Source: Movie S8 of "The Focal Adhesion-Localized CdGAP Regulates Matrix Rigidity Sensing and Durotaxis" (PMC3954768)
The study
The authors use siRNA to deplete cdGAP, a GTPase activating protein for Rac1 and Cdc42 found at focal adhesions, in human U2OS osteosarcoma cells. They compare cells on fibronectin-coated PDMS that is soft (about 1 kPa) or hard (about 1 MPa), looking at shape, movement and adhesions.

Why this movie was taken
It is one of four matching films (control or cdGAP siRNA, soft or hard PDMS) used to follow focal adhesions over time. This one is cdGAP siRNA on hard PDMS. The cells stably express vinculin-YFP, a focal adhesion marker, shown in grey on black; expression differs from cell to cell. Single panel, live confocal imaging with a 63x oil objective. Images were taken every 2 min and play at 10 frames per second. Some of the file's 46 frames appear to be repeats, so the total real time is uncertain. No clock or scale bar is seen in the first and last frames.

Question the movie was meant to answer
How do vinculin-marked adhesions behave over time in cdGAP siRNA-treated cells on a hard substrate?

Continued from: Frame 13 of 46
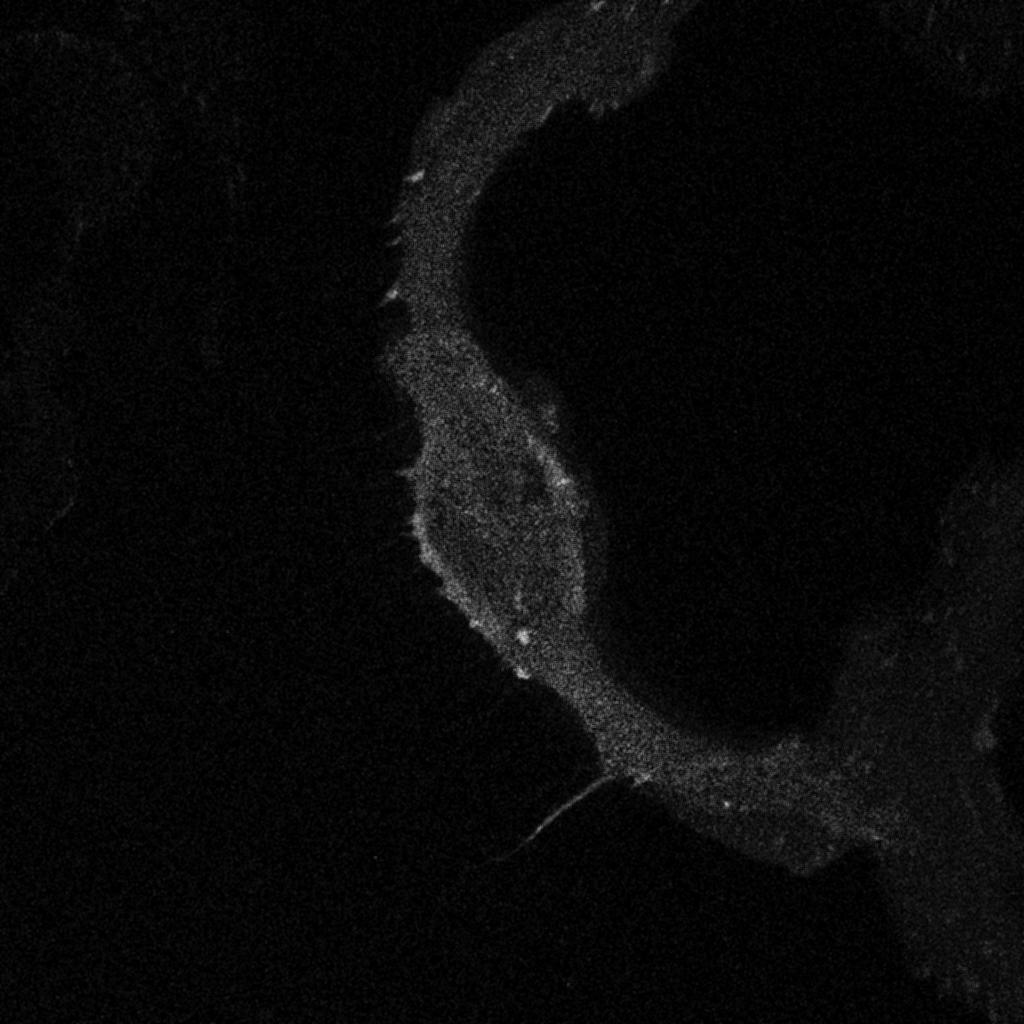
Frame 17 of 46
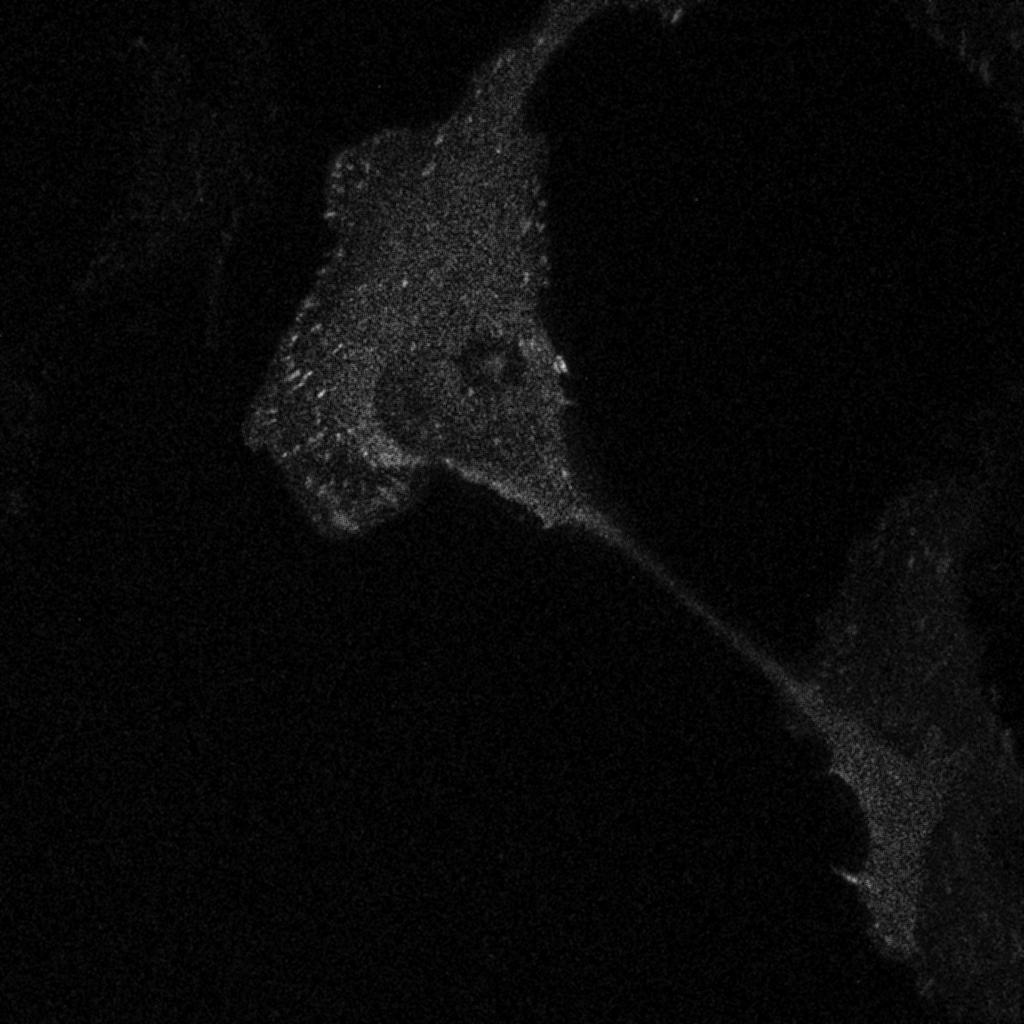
The cell reverses polarity again: its outer margin, the rear until now, becomes the main front. A small lobe buds from the waist between nucleus and strand, then spreads along the margin and fans back past the nucleus. Small vinculin spots come first, then oblique streaks just behind the rim; some stay at about the same place as the edge passes them, consistent with nascent adhesions maturing under load. An older adhesion near the strand first slides slightly inward while its edge withdraws, brightening early in that slide, then holds still and dims once the new lamella engulfs it. Sliding therefore goes with a pulled, retreating edge, and it stops when the edge protrudes.

My broad route toward the neighbour was short-lived: the arm collapses to a thread, and the nucleus moves toward the strand. The long-lived adhesion on that side ends up at the retreating edge, then disappears, so persistence beneath the body did not save it once rear tension probably reached it. The pad still grips, showing elongated adhesions that later dwindle to a spike, and probably resists the pull. The concave edge gains a row of short adhesions as the body widens. Frequent repolarisation could fit excess Rac1 activity, but needs the control.

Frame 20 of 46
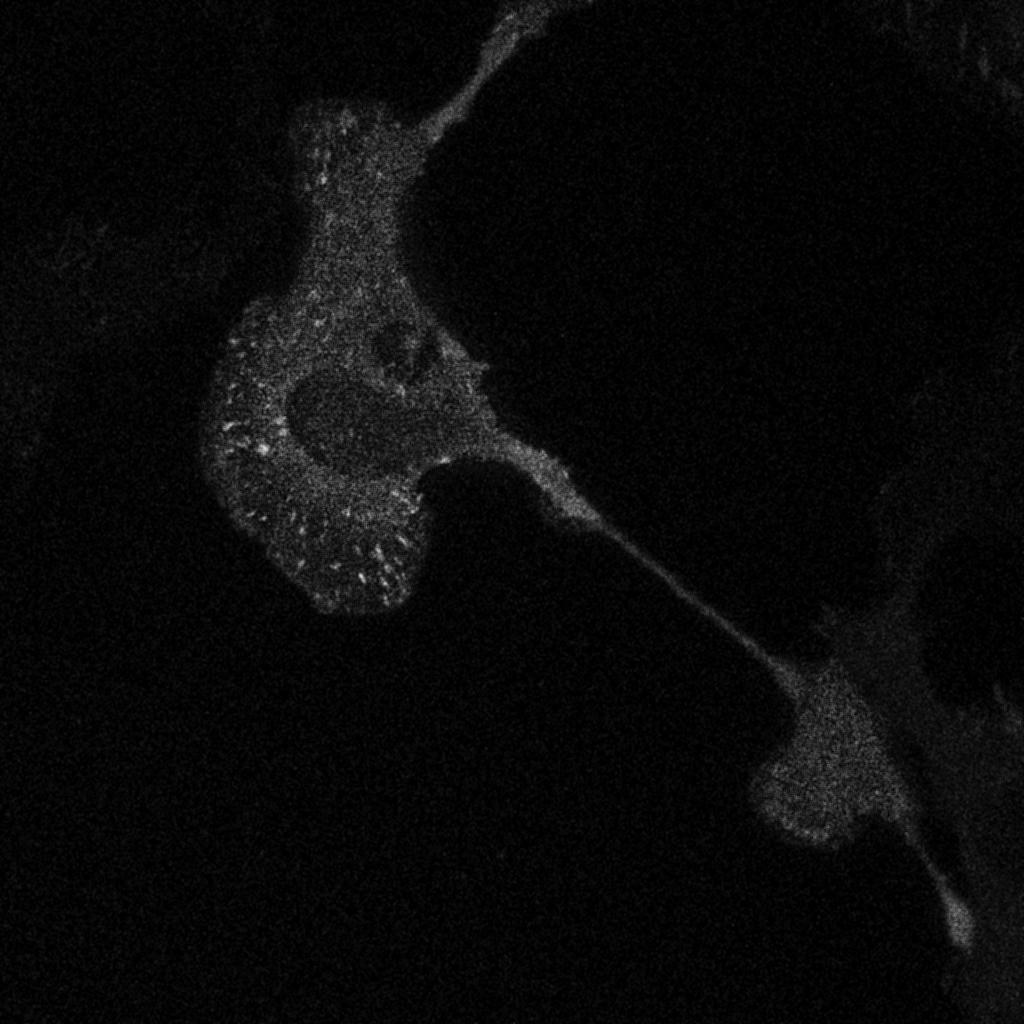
The cell commits to its outer margin as front. The separate lobes on either side of the old corner merge into a crescent lamella around the nucleus, and the nucleus and round body follow. Many short, roughly radial adhesions form behind its rim. The brightest, near the edge at first, stays put and brightens as the rim passes it, supporting the idea that fixed nascent adhesions are reinforced under load.

The concave side is now the rear. Its adhesions give way to small spikes and then mostly vanish as that margin withdraws, and the strand's broad base thins to a cord, probably by myosin contraction. One spot below the nucleus holds the margin in place, brightening and then dimming. The strand-side lobe keeps its own adhesions, so a waist returns.

The pad loses its gripping spike, narrows its far end to a bulb-tipped tail and swells a lobe with few distinct adhesions. It apparently protrudes semi-independently, so my assigning it to this cell remains uncertain. The thread's near end thickens, probably with cytoplasm drawn from the arm.

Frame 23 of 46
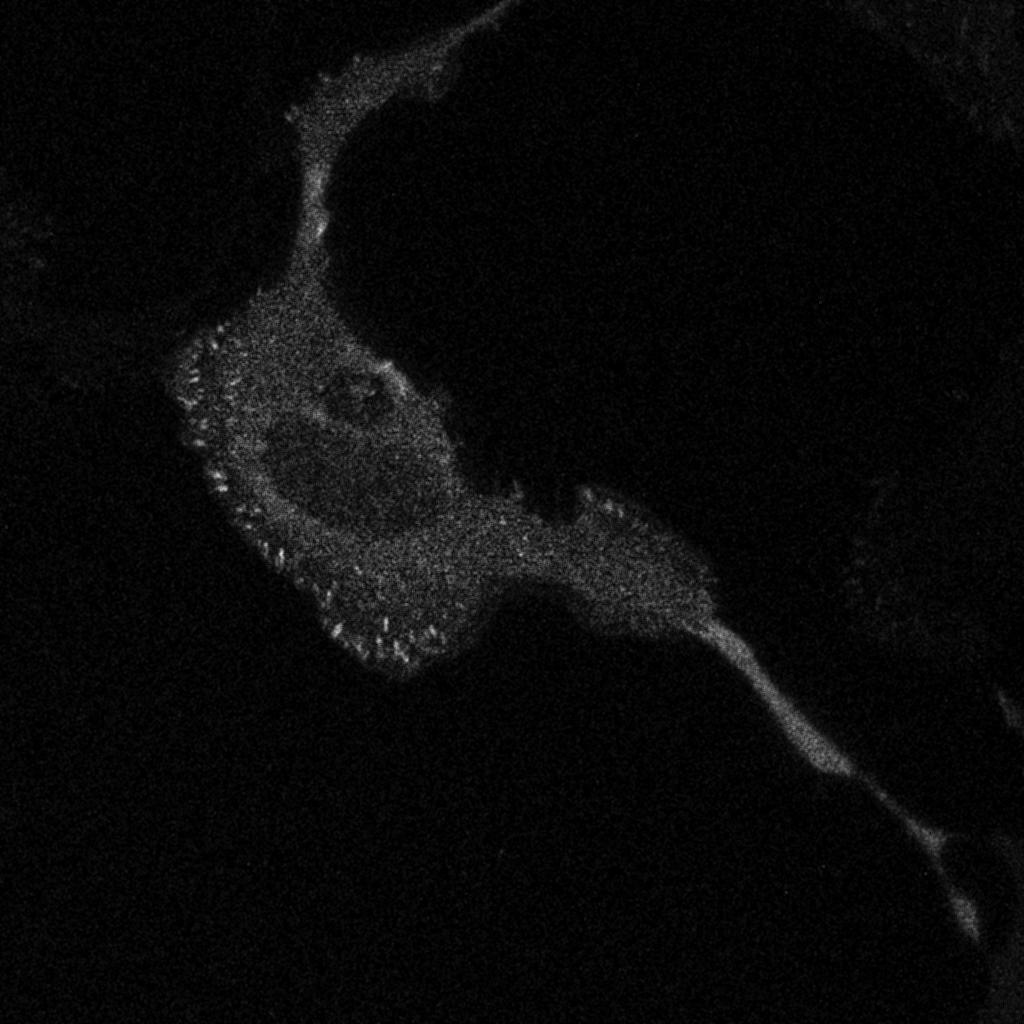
The cell draws its distant pad inward while reinflating the arm, so it now has a second protrusive region opposite its outer front. The thread's thick base spreads into a lobe, with short adhesions along its concave-side margin. The link to the pad then fills with vinculin-rich cytoplasm as the pad shrinks to spikes and finally a tapered cord. This continuity strengthens the case that the pad belonged to this cell. Its bulb-tipped tail barely moves, probably still anchored. Contraction of the pad may help fill the arm, alongside local actin growth. The cleft below the nucleus also fills, despite the adhesion that had held it.

The outer front advances only modestly, and its adhesions become a row close to the rim. Many deeper spots, including the bright one beside the nucleus, fade as the body passes over them, so reinforcement there was brief. Toward the strand, the lobe loses most of its adhesions and narrows to a stalk, while its far part spreads along the strand. Grips again fail region by region.

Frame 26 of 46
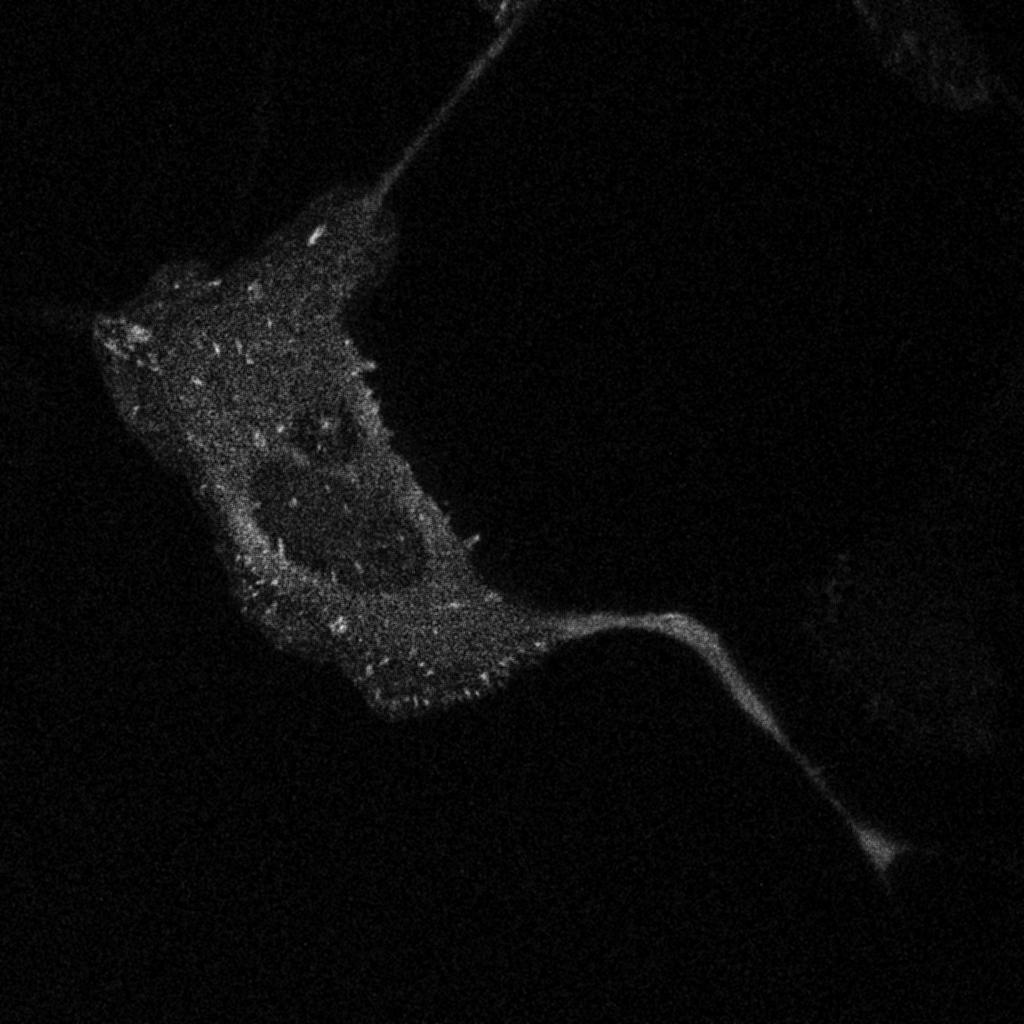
The cell drives its outer margin forward and collapses the arm, so the second protrusive region I described was brief. The lobe first shrinks to short marginal adhesions, then disappears, leaving a bent cord. The tail's bulb empties and its knot is drawn inward, so that anchor also gives way, probably under myosin pull. Meanwhile, a smooth lamella fills the notch between body and arm, then gains a row of short adhesions.

On the strand side, the stalk thins before its base fans out. A bright streak holds its place as the stalk shifts away, then lies beneath the new lamella. The adjacent corner extends to a point crowded with adhesions.

Several earlier front adhesions also stay fixed: one brightens into a patch well behind the rim, while another now lies at the nucleus's edge. Passage therefore does not always clear them. More spots appear under the nucleus, though a focus shift could contribute. The concave margin withdraws to small adhesion-bearing spikes.

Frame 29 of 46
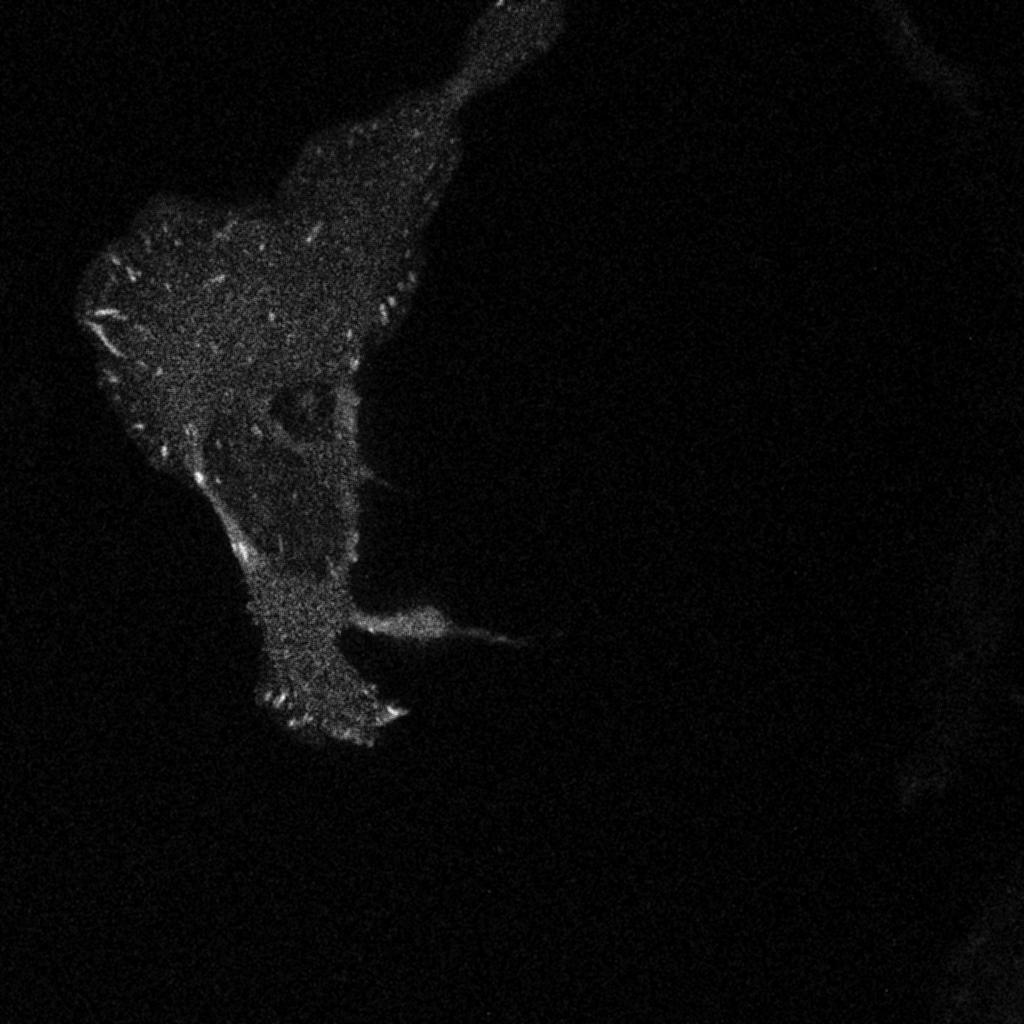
The cell pulls in its long tail and moves its main protrusive activity to the strand side. The tail's outer knot is first dragged inward by about a third of a nuclear length on its taut thread. The far segment then disappears within one frame, and the shaft recoils by more than a nuclear length to a short club that later trails a fine fibre, as expected when the last grip slips and then fails under tension. At the strand, the lamella advances in steps, and a swelling enters from the strand's far end until the two nearly meet. It could be this cell's cytoplasm or a neighbour's protrusion.

Adhesions again stay fixed: the bright strand-side streak now lies deep inside, dimmer, while new ones mark the concave flank. At the outer corner, two streaks lengthen into a V as lamella spreads around them, consistent with maturation under load.

The lamella that filled the notch at the arm did not last as a front. Its sides draw in, leaving a foot with adhesions clustered at its tips. Vinculin brightens along the inwardly curved margin beside the nucleus, probably a tensed edge between grips. The spots beneath the nucleus stay bright until late in this interval, then fade.

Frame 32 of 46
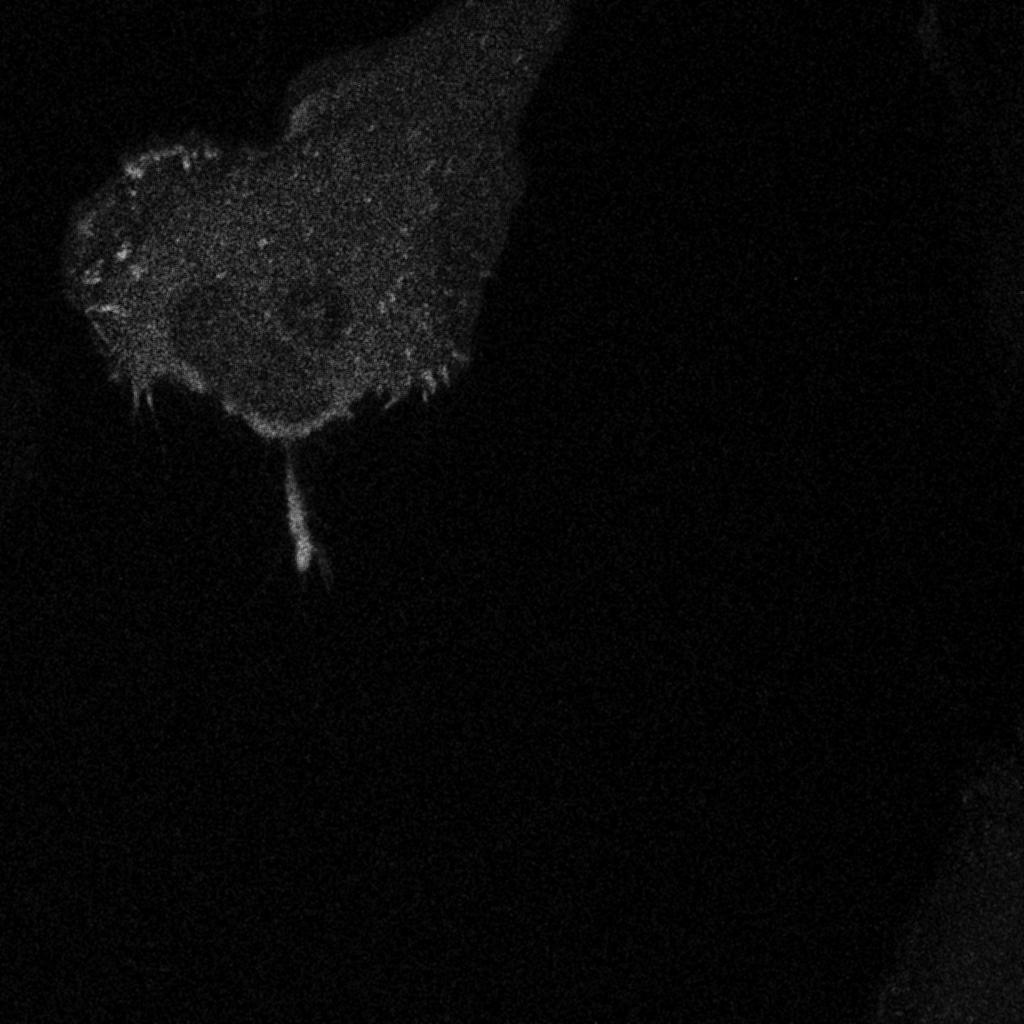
The cell releases its arm-side rear and repolarises toward the strand. The recoiled club is absorbed first. The foot narrows and about half of its adhesions are lost while the rest still grip at its tips; it then collapses within one frame to a forked tail, finally hanging from the body by a thread. The nucleus and round body move toward the strand, probably because myosin contraction outpulls the failing grips. The curved margin beside the nucleus dims as it is drawn into a rounded rear, but that rear keeps a rim richer in vinculin than the cytoplasm, fitting an edge that relaxes partly as its grips fail, although thicker cytoplasm could also brighten it.

Meanwhile, the strand's neck fills until body and swelling form one broad extension, favouring the swelling as this cell's own cytoplasm, though an overlapping neighbour remains possible. A thin lamella spreads along the concave flank, past short adhesions that stay put and end up inside it. Its rear corner then bears radial, spiky adhesions, probably under load. The outer-corner V persists but dims, so its maturation was limited. The outer lobe's new bright rim may be a ruffle rather than adhesion.

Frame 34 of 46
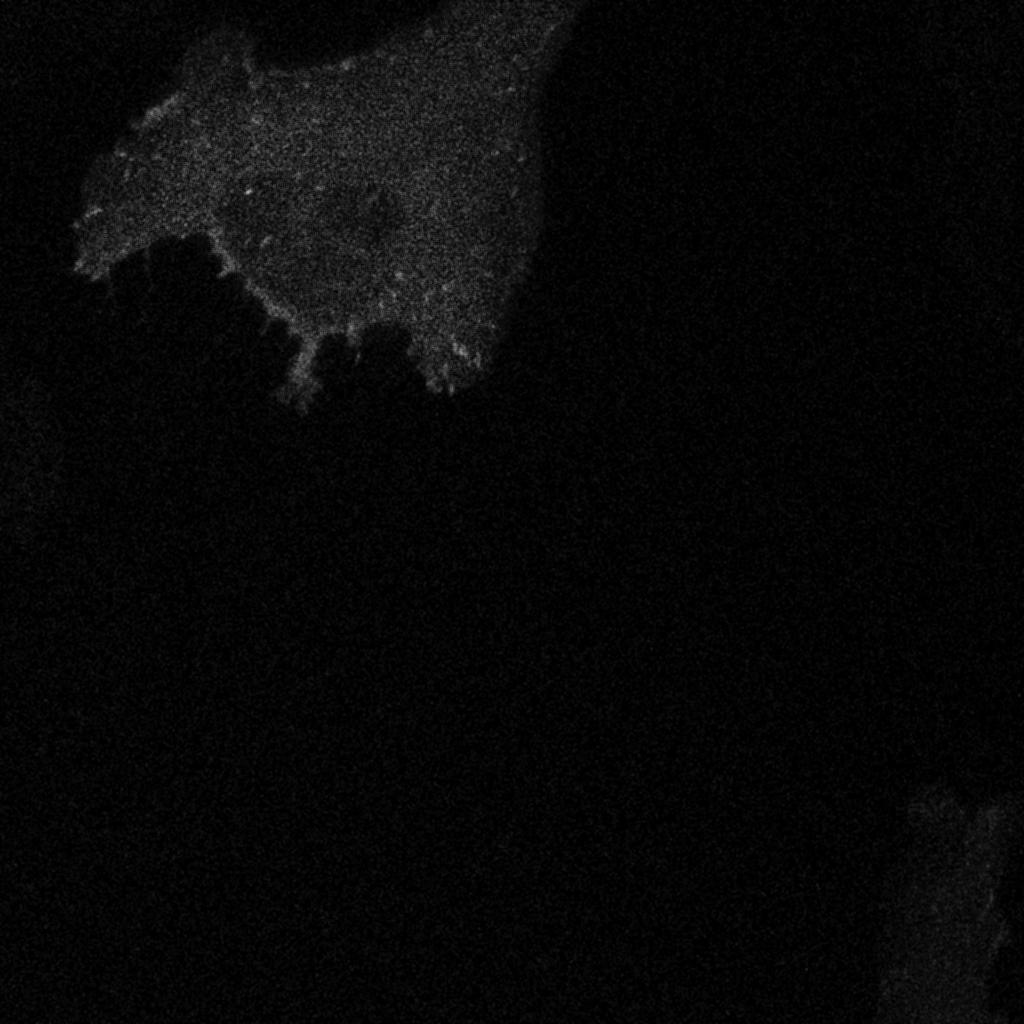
The cell continues its repolarisation toward the strand, hauling its rear forward. The nucleus and round body move that way, and the forked tail is reeled in, faster in the second half, from a thin-necked thread to a short club joined by a thicker neck. Myosin contraction with weakened tail adhesion is the likely cause. Between the remaining grips the rear margin scallops inward into spiky arcs, still lined with vinculin, probably where tension concentrates.

The outer lobe becomes a trailing arm: its underside withdraws, the V disappears and most interior adhesions fade, leaving a few at the tip. Its bright rim breaks into small spots, so it was not lasting adhesion. At the concave-side corner, by contrast, a bright streak stays in place, holding a foot while the margin beside it retreats. Another fixed spot now lies beneath the nucleus.

Protrusion continues ahead: lamella fills the notch between outer lobe and strand, then a thin, vinculin-poor lobe projects there, while the concave flank advances slightly with few adhesions.

